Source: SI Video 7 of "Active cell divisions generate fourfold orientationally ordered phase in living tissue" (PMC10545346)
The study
The authors film living embryos of the crustacean Parhyale hawaiensis by multiview light-sheet microscopy, starting about three days after egg lay, flatten the curved surface of the trunk ectoderm into a 2D map, track cells, and ask how cell proliferation relates to tissue flow and to the arrangement of cells.

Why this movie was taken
It appears to be a close-up following one cell of the trunk ectoderm, and any descendants, over time (inferred from the text and frames; the file has no descriptive caption). Transgenic embryo, untreated as far as stated; the grey signal is most likely the fluorescent nuclear marker. Black lines appear to be computed (Voronoi) cell outlines, not a membrane stain. The orange outline and coloured fill appear to mark the followed cell or cells; the fill's colour code is not explained. Single panel, 5 min per frame, printed clock 72:30 to 94:55 h (probably after egg lay; a matching figure uses times about 3 h earlier). Scale bar 15 µm. Body axes are not labelled.

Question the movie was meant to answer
What does a single ectoderm cell do over this period, and how are it and any descendants arranged relative to their neighbours?

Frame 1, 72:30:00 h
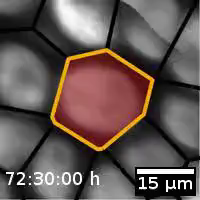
The trunk ectoderm of *Parhyale* is a single-layered epithelium that spreads over the yolk and builds the segmented body wall, and here one of its cells is being followed among its neighbours. In other work on this species, ectoderm cells assemble into transverse rows, each corresponding to one parasegment, and each row then goes through two rounds of divisions oriented along the head-to-tail axis, giving first two and then four rows (PMC5929908). Every division adds a cell to the sheet, so the angle of the spindle and the way neighbours make room both affect how the tissue extends and packs. The movie tests this at the scale of one lineage: whether and when the cell divides, along which axis, and where any daughters settle.

The followed cell appears to be in interphase. Its nucleus, most likely reported by the fluorescent nuclear marker, is broad, smooth-edged and diffuse, roughly 20 µm across, without compact chromosomes or a metaphase plate. The cell's territory is about 27 µm wide and six-sided. Rows are hard to see in so small a field, but the study's wider view of the same embryo (SI Video 6) shows the cell already lying in a one-cell-wide transverse row. The borders are probably computed from nuclear positions, so they report packing rather than true membrane shape. One adjacent nucleus is much brighter, perhaps from more marker or denser chromatin; a single frame cannot say which.

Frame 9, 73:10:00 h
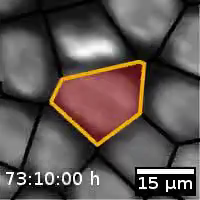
The bright cell bordering the followed cell is going through mitosis, which settles the earlier question: its brightness came mainly from condensing chromatin. Its nucleus compacts into a dense bar, probably a metaphase plate seen edge-on, by 72:45 and holds that form until about 72:55. By 73:05 a smaller chromatin mass lies closer to the followed cell, with a new border on its far side. This is most likely one daughter set after anaphase, with its sister beyond the field. The plate lies roughly parallel to the shared border, so the spindle probably pointed toward the followed cell.

The followed cell stays in interphase, its nucleus still broad and diffuse, but its territory shortens along that axis from about 27 to 23 µm. It goes from six sides to five, nearly losing contact with another neighbour. The abrupt change partly reflects recalculated borders, but its nucleus also flattens, suggesting that the arriving daughter really is crowding it.

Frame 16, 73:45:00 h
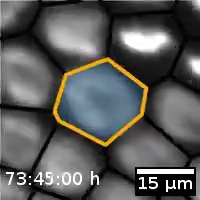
Cell division is spreading through the sheet around the followed cell, which itself remains in interphase with a broad, diffuse nucleus. The first neighbour's daughter is leaving mitosis: its compact chromatin fades and spreads from 73:10 to 73:20, and by 73:45 it has a full-sized interphase-like nucleus, supporting the earlier reading of anaphase.

The adjoining neighbour then enters mitosis. It has condensed by 73:30 and forms a probable metaphase plate by 73:35–73:40. By 73:45 a smaller chromatin mass sits nearer the followed cell, behind a new far border, indicating anaphase. Both plates lie similarly, suggesting shared spindle orientation. A third nearby cell also condenses. In the study's wider view, these mitoses belong to the next row, which is dividing ahead of the followed cell's own row.

The followed cell regains contacts, going from about five sides to seven (one very short), and its nucleus rounds up, so the earlier squeeze was transient. Its fill changes at 73:25 without mitosis. In the wider view every cell of its row changes fill at that same moment, so the fill is a label given to the row and does not report this cell's packing or cell-cycle state.

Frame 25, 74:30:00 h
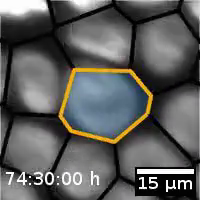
The two neighbours that were dividing finish mitosis almost together, while the followed cell stays in interphase with a broad, diffuse nucleus. Their chromatin is still compact at 73:50 but has spread and dimmed by 74:00, so decondensation and nuclear re-formation take about ten minutes or less. The daughter bordering the followed cell then rebuilds a large, round nucleus more gradually.

As the new daughters settle side by side, the followed cell's territory shortens toward them from about 22 to 19 µm while its width hardly changes. This shortening is gradual, unlike the earlier jump, and probably reflects crowding as the daughters take up space, although tissue flow could contribute.

The cell has seven sides at both ends but briefly six at 74:20, so its contacts shift only slightly. Very bright nuclear signal two cells away by 74:30 suggests another cell is entering mitosis, so local division probably continues.

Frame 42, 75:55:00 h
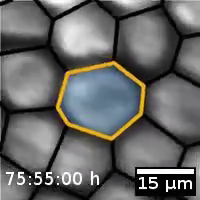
The neighbourhood moves into a calmer phase in which new cells settle and packing evens out, while the followed cell stays in interphase. The bright cell two positions away does divide: its broad, bright chromatin gives way by 74:40 to a smaller compact mass nearer the followed cell, behind a new far border, indicating anaphase between 74:35 and 74:40. That daughter is still compact at 74:45 and has a dim, spread nucleus by 75:00, which fits the quick mitotic exit seen earlier.

No neighbour sharing a border with the followed cell divides here. Its territory stops shortening, recovering slightly from about 19 to 20 µm while its width falls from about 24 to 23 µm. It drops briefly to six sides, then returns to seven of more even length. Crowding by the daughters has probably relaxed as neighbours shift slightly, without lasting loss of contacts. The calm is local: in the study's wider view the followed cell's own row has begun to divide near its middle by 75:45.

One daughter from the earlier divisions gains a rounder, brighter nucleus by 75:40–75:55. It remains broad, so marker re-accumulation or growth after mitosis seems likelier than renewed condensation.

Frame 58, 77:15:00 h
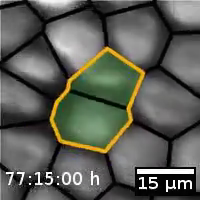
The followed cell finally divides, in near-synchrony with a bordering neighbour. Its chromatin begins to clump by 76:15, is coarse by 76:20, forms a metaphase plate by 76:25 that lasts to 76:35, and has separated into two compact masses by 76:40. The neighbour condenses slightly later and separates 5–10 min later. Both plates lie parallel, matching the spindle orientation of the earlier divisions. The followed cell's plate runs along its longer axis, about 23 by 20 µm, so its spindle appears to span the shorter one. A tissue-level cue probably outweighs cell shape, though computed outlines may misstate true shape.

The daughter nuclei move from about 12 to 19 µm apart between 76:40 and 76:50, then return to about 13 µm by 77:15 as they decondense, probably through nuclear re-centring and pushback from neighbours. The two daughter pairs form a rough two-by-two block, with their new borders nearly in line.

Both daughters share one new fill, which appears at their birth. In the study's wider view, other cells of the row take the same fill as they divide, starting near the middle of the row about an hour earlier. A ragged wave of division moving outward along the row thus probably reaches this cell now; in other work such waves run from the midline to the sides (PMC5929908).

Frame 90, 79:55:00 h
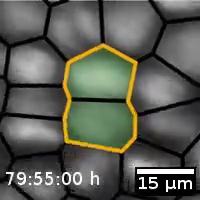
The sheet around the new sisters is building an ordered grid through more parallel divisions, while both sisters return to interphase with broad, diffuse nuclei. The sister pair turns so that its shared border rotates by about 15°, roughly half of it by 77:30 and the rest unevenly, with wobbles of several degrees. The sister pair beside it turns the same way, while more distant borders keep their tilt, suggesting local post-mitotic repositioning rather than whole-sheet rotation.

The neighbour on the opposite flank condenses by 78:10, is in anaphase at 78:35, and has two decondensing daughters by 79:00. Its spindle matches the followed cell's, so its new border nearly continues theirs. By 79:55 that border has slid about 3–4 µm away, probably resolving a near four-way meeting into three-way junctions.

A cell beside the lower sister also divides: its chromatin clumps by 79:40 and condenses by 79:50, and by 79:55 a new border and a flattened, bright daughter nucleus appear while the adjacent daughter narrows. Shared spindle orientation thus seems to be stacking cells into short files.

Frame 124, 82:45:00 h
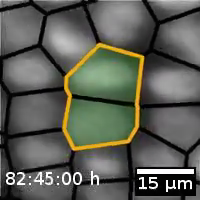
Parallel divisions continue around the sister pair and extend the grid, while both sisters stay in interphase with broad, diffuse nuclei. The cell beneath the lower sister condenses from 80:00 and has split by 80:20, when a compact, intensely bright daughter mass sits against the lower sister behind a new far border parallel to the sisters' own. By 80:50 this nucleus has dimmed and spread. Its diagonal neighbour divides about 15 min earlier, again with a matching border.

The lower sister lengthens to about 14 µm as the cell below condenses, then drops abruptly to about 11 µm when that daughter arrives, and almost loses one flank contact. The contact recovers by 81:50, but the length only partly, to about 12 µm by 82:45, so the sheet absorbs the new daughter without lasting change to the lower sister's contacts. The abruptness partly reflects recalculated borders. The narrow daughter on the other flank also widens from about 8 to 11 µm, evening out its file.

By 82:45 the sisters' border nearly lines up with borders on both flanks, each offset falling from 3–4 µm to under 2 µm. This weakens my earlier idea that the near four-way meeting had resolved stably; neighbours probably slide back into register, forming transverse rows.

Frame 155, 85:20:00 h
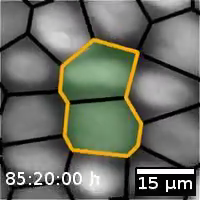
Division pauses around the sister pair, which stays in interphase, and the grid loosens on one of its flanks. The pause is local: in the study's wider view a second round of divisions has already begun near the middle of the row by 84:55. Between 83:10 and 83:35 the sisters' border swings by about 13°. The flanking pair whose border nearly met theirs slips out of register: the offset grows from under 1 µm to about 6 µm. The upper cell of that pair now wedges in at the sisters' boundary, pressing mostly on the lower sister. A short contact has lengthened, so no neighbour exchange was needed. Partly a recalculated border, the slip is supported by the flank nucleus moving the same way, and it persists. Alignment on the other flank weakens less, to about 3 µm. The transverse register I inferred at 82:45 was therefore not stable.

The lower sister lengthens along the division axis from about 12 to 14 µm, and the cells below and beside it lengthen too, probably through regrowth after division or tissue stretch. Two bordering nuclei brighten without forming plates, perhaps approaching mitosis.

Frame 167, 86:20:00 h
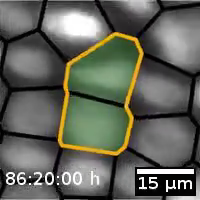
The grid pulls back into register around the sisters as division resumes beside them. The sister pair stays in interphase, but its shared border swings by almost 20°: slowly from 85:40, then by about 10° in the last ten minutes. On the flank that had slipped, the offset falls from about 6 to 3 µm, and on the other flank from about 3 to 1 µm. The loosening at 85:20 was therefore largely reversible, suggesting that rows are held only loosely in line.

Of the two bordering nuclei that had brightened, the one on the upper sister's flank enters mitosis: its chromatin becomes intensely bright by 86:10 and a compact bar by 86:20, probably a metaphase plate. The other dims, so its brightening was not a sign of mitosis.

The upper sister gains a contact of about 4 µm with a cell it had barely met, while its border with the neighbour between that cell and the dividing one halves. Chromatin shifting during condensation may exaggerate this, because the computed outlines follow nuclear positions.

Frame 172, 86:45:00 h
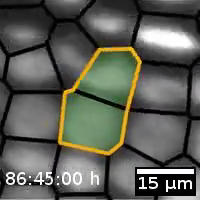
Mitosis spreads along the far side of the upper sister, and here a newborn cell changes who neighbours whom. The condensed flank neighbour enters anaphase by 86:25: a smaller chromatin mass lies nearer the sisters behind a new far border, then spreads and dims by about 86:40. This daughter wedges between the upper sister and the flank cell beside it, ending their contact of almost 7 µm and touching the lower sister. The five-minute jump is partly recalculated outlines, but the separation persists, unlike earlier squeezes. The upper sister narrows from about 17 to 13 µm, then partly recovers; both sisters stay in interphase.

The cell beyond the upper sister probably divides too, its compact nucleus fading by 86:45. On the opposite flank, a diagonal neighbour clumps its chromatin by 86:35 and forms a probable metaphase plate by 86:40, roughly parallel to the sisters' border. Below it, the flanking pair's border now meets the sisters' almost exactly, so register improves there while the newborn cell disrupts it on the other side.

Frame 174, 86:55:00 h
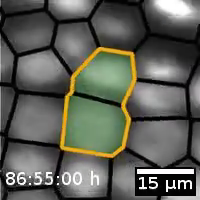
The diagonal neighbour divides within about ten minutes, and the flank cell beneath it takes up the shove. Its metaphase plate, still intact at 86:45, has split by 86:50 into two chromatin masses about 12 µm apart. They are about 17 µm apart by 86:55, so anaphase separation continues as the nearer daughter dims and spreads; the farther one stays brighter. The spindle again points across the rows. The nearer daughter takes a longer contact with the upper sister, while the flank cell is squeezed along the division axis from about 12.5 to 9.5 µm and touches the lower sister, pushing that flank out of register by almost 4 µm.

On the opposite flank, the earlier newborn cell withdraws: by 86:50 the flank cell it had displaced touches the upper sister again, and that contact reaches almost 5 µm. The separation I called persistent was therefore reversible, lasting about 25 minutes. Row alignment there is largely restored, probably by post-mitotic relaxation, though computed outlines sharpen these jumps. Both sisters stay in interphase.

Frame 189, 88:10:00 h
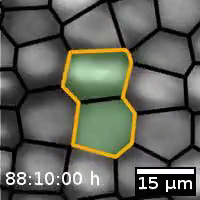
The upper sister is probably preparing to divide, about 11.5 h after its birth, while the lower sister stays in interphase. The upper nucleus flattens into a bright, streaky band along the row by 88:10, unlike the lower sister's even, dim nucleus. This suggests early chromatin condensation, but the band is too broad for a metaphase plate, and an earlier brightening came to nothing.

The newborn across the far flank dims by 87:10, then slowly regains signal, probably as its nucleus re-forms. The flank cell beneath it recovers its length, restoring register to about 1 µm by 87:20. Both flanks then slip to about 5–6 µm as the sisters' border swings roughly 20°, fastest between 87:45 and 88:00.

Beyond the upper sister, the earlier-born cell that withdrew from the flank spreads over almost its whole far edge. The previous occupant's contact shrinks gradually from about 9 to 2 µm, so the column straightens while the transverse rows loosen.

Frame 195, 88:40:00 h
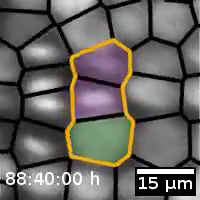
The upper sister divides after a cycle of about 11.75 h, confirming that its flattened chromatin band was the approach to mitosis. The chromatin sharpens into a metaphase plate along the row by 88:20, splits in anaphase at 88:25, and has formed two masses about 11 µm apart by 88:30. The spindle again spans the shorter axis (about 13 versus 17 µm), supporting a tissue-level orientation cue over cell shape. The farther daughter decondenses first; its sibling is still compact at 88:40.

Both cells on one flank follow 10–15 minutes later, condensing by 88:25 and splitting by 88:40 with matching spindles. Two flank cells become four, stacked beside a file of three. In the study's wider view these divisions lie at the outer edge of a second round that began near the middle of the row, so a wave reaching this position probably explains the near-synchrony; in other work the second round also spreads from the midline outward (PMC5929908).

The lower sister stays in interphase, so the sisters are now out of phase, and it shortens from about 13 to 11 µm, probably under crowding. Only the new daughters change fill, as cells across the row do when they divide, so from the first division onward the fill marks division round.

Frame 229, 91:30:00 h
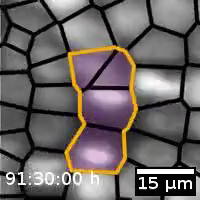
The lower sister finally divides, about 14.75 h after its birth and 3 h after the upper sister. Its nucleus is still diffuse at 91:00, clumps by 91:10, forms a plate by 91:15–91:20 and splits at 91:25; by 91:30 two bright chromatin masses sit about 15 µm apart near opposite poles, in late anaphase or telophase. The spindle again points across the rows, although the mother cell was nearly as long as wide. The clone lengthens from about 28 to 33 µm, and the upper pair is compressed by roughly 3 µm.

On one flank, the cell beside the lower sister splits first, by 90:35, and decondenses by 91:00; the cell above it has condensed by 91:30. In the study's wider view, the next lower cells along that flank also divide before the clone's own lower cell. The opposite flank's newborns stay in interphase. The lower sister's delay argues against a strict shared clock or a perfectly smooth wave.

The upper pair's border swings by about 60° in abrupt jumps: up to 40° at 89:10, back to about 10–35°, down to 6° at 90:15 and up to 41° five minutes later, then near 50°. Such jumps in one step probably exaggerate the movement, but the later tilt persists. The cells now lie diagonally, so oriented division alone does not guarantee a straight file.

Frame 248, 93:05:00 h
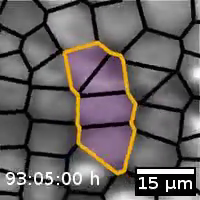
The clone's second division round finishes, giving four interphase cells, while mitosis moves outward to the surrounding cells. The lower daughters decondense by 91:45 and their border tilts through roughly 15–20°, ending almost in line with the border on one flank. The upper pair's border swings back and forth but stays diagonal, at about 35–55°, so the clone remains an imperfect file about 34 µm long.

The condensed flank cell has two compact chromatin masses by 91:45 and spread nuclei by 92:00, again with its spindle across the rows. Its outer neighbour condenses strongly by 92:40 and has split by about 93:00. The flank's nearer-born lower daughter then shifts outward, probably into space between the separating masses, and its contact with the clone shrinks from about 5 µm almost to a point.

Two divisions in the row below push on the clone's lower end. A diagonal neighbour has split by 91:35, and the lowest clone cell tapers and its border with its sister narrows until about 92:00, then recovers by 92:15. Another cell below condenses by 92:40 and has split by 93:00, more obliquely; one daughter wedges in and the lowest cell tapers again. The first taper reversed within half an hour; recalculated outlines probably exaggerate both.

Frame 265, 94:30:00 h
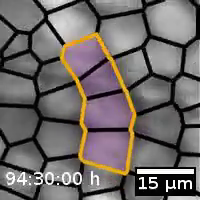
The clone straightens toward a single file of four interphase cells by rearranging, without further division. The upper pair's border averages about 35°, down from about 45° in the previous period, although it swings between roughly 50° and 20° on the way and is near 37° now. The second cell gains about 5 µm of contact with one flank, and the upper half narrows from about 15 to 10 µm while the clone lengthens from 34 to 37 µm. Post-mitotic sliding can thus help straighten what oriented division left crooked.

Neighbours exchange beside this pair: one flank cell loses its short contact with the clone by 93:50, and the cells above and below it join, their new border growing from about 3 to 8 µm. That sustained growth makes a true rearrangement likely.

Both abrupt changes at 93:05 prove reversible. The lowest cell regains a broad end, and the flank daughter recovers about 6 µm of contact, though only after 94:15. That last, sheet-wide jump may be exaggerated by recalculated outlines or mapping. Several borders now nearly meet across the clone, so transverse register improves again.

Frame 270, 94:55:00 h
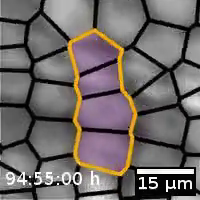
The clone ends the movie as four interphase cells in a nearly straight single file, all with diffuse nuclei, and its shape keeps fluctuating without further division. The upper pair's border tilts between roughly 45° and 22° and ends at its flattest for this period. The file itself becomes upright mostly in the last five minutes. That jump could partly be recalculated outlines and its persistence cannot be tested, so straightening looks like a trend with relapses. Borders beside the upper pair are 2–3 µm out of line again, so register stays loose.

On one flank, the contact between two cells shrinks from almost 9 µm at 94:40 to about 1 µm, nearly a four-way meeting. This is probably an approaching neighbour exchange, not a completed one.

Across the movie, one cell makes four in two rounds, the second coming about 11.75 h after the first in one daughter and 14.75 h in the other, with every spindle across the rows. This matches the known building of a parasegment, in which each founder cell gives one column of four cells, named a to d from head to tail (PMC5929908). Oriented division apparently sets the file, while post-mitotic sliding and neighbours' divisions repeatedly disturb and repair it.

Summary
The trunk ectoderm is an epithelium that adds cells by mitosis, and here oriented divisions turn one cell into a file. From 72:30 the followed cell stays in interphase while neighbours in the next row divide and briefly squeeze it. The study's wider view (SI Video 6) shows that it already belongs to a one-cell-wide transverse row. It divides at 76:40. Its two daughters lie end to end, and neighbouring divisions with similarly oriented spindles build a grid around them, well developed by 82:45. The upper daughter divides at 88:25 and the lower at 91:25. Four interphase cells result, in a nearly straight file about 37 µm long at 94:55. In other work, two such divisions turn each row into the four rows, a to d, of one parasegment (PMC5929908).

The final file covers roughly the area the cell had at 72:30, but that area had shrunk by about 30% before the first division, so the clone's territory ends about 1.4 times as large as its mother's just before she divided. Division therefore goes with both partitioning and regained or added area. The order is not static: borders swing, the upper pair turns diagonal, and rows slip out of register and return. Oriented division probably sets the pattern, while post-mitotic sliding helps repair it. Computed outlines exaggerate some abrupt changes.

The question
The movie answers the question clearly for this one cell. It waits over four hours, divides once, then each daughter divides once, giving four cells stacked in a single file. The frames at 72:30 and 75:55 show the undivided cell, 86:20 the two daughters, 88:40 the three-cell stage and 94:55 the four-cell file. Neighbours end as flanking files whose borders only loosely align with the clone's.

The movie answers only partly how that order arises. It carries no axis labels, but the study's wider views, in which new rows join at the edge below the clone, indicate that the file runs head to tail with its upper end toward the head. Without a membrane marker or perturbation, the movie cannot confirm true contacts or separate spindle orientation from tissue flow. One clone cannot show how typical this is.

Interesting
1. The first two clone divisions place the spindle along the shorter cell axis (20 versus 23 µm, then 13 versus 17 µm). A polarity or tension cue may override the long-axis rule common in other epithelia. I am moderately confident, because the outlines are computed. Membrane and spindle labels, then planar-polarity knockdown or laser-altered tension, would test this.

2. The sisters divide 3 h apart, upper (head-side) first, whereas two flank cells follow the upper sister within 10–15 minutes. In the wider view each round spreads raggedly outward from the middle of the row, and on the outer flank the lower, tail-side cells divide before the clone's lower cell does. In other work tail-side cells divide slightly before their head-side sisters (PMC5929908), so this clone appears to reverse the usual order. The delay is clear, but its cause is a guess. Comparing many sister and neighbour pairs with a cell-cycle reporter would test it.

3. Misalignment often reverses: rows slip at 83:35 and partly recover by 86:20, and the upper pair's border, near 45° around 92:30, averages about 30° at the end. Junction tension may restore order, but flow or mapping could contribute. I am fairly confident of the repeated swings, less of repair. Membrane imaging with myosin inhibition or junction ablation would test this.

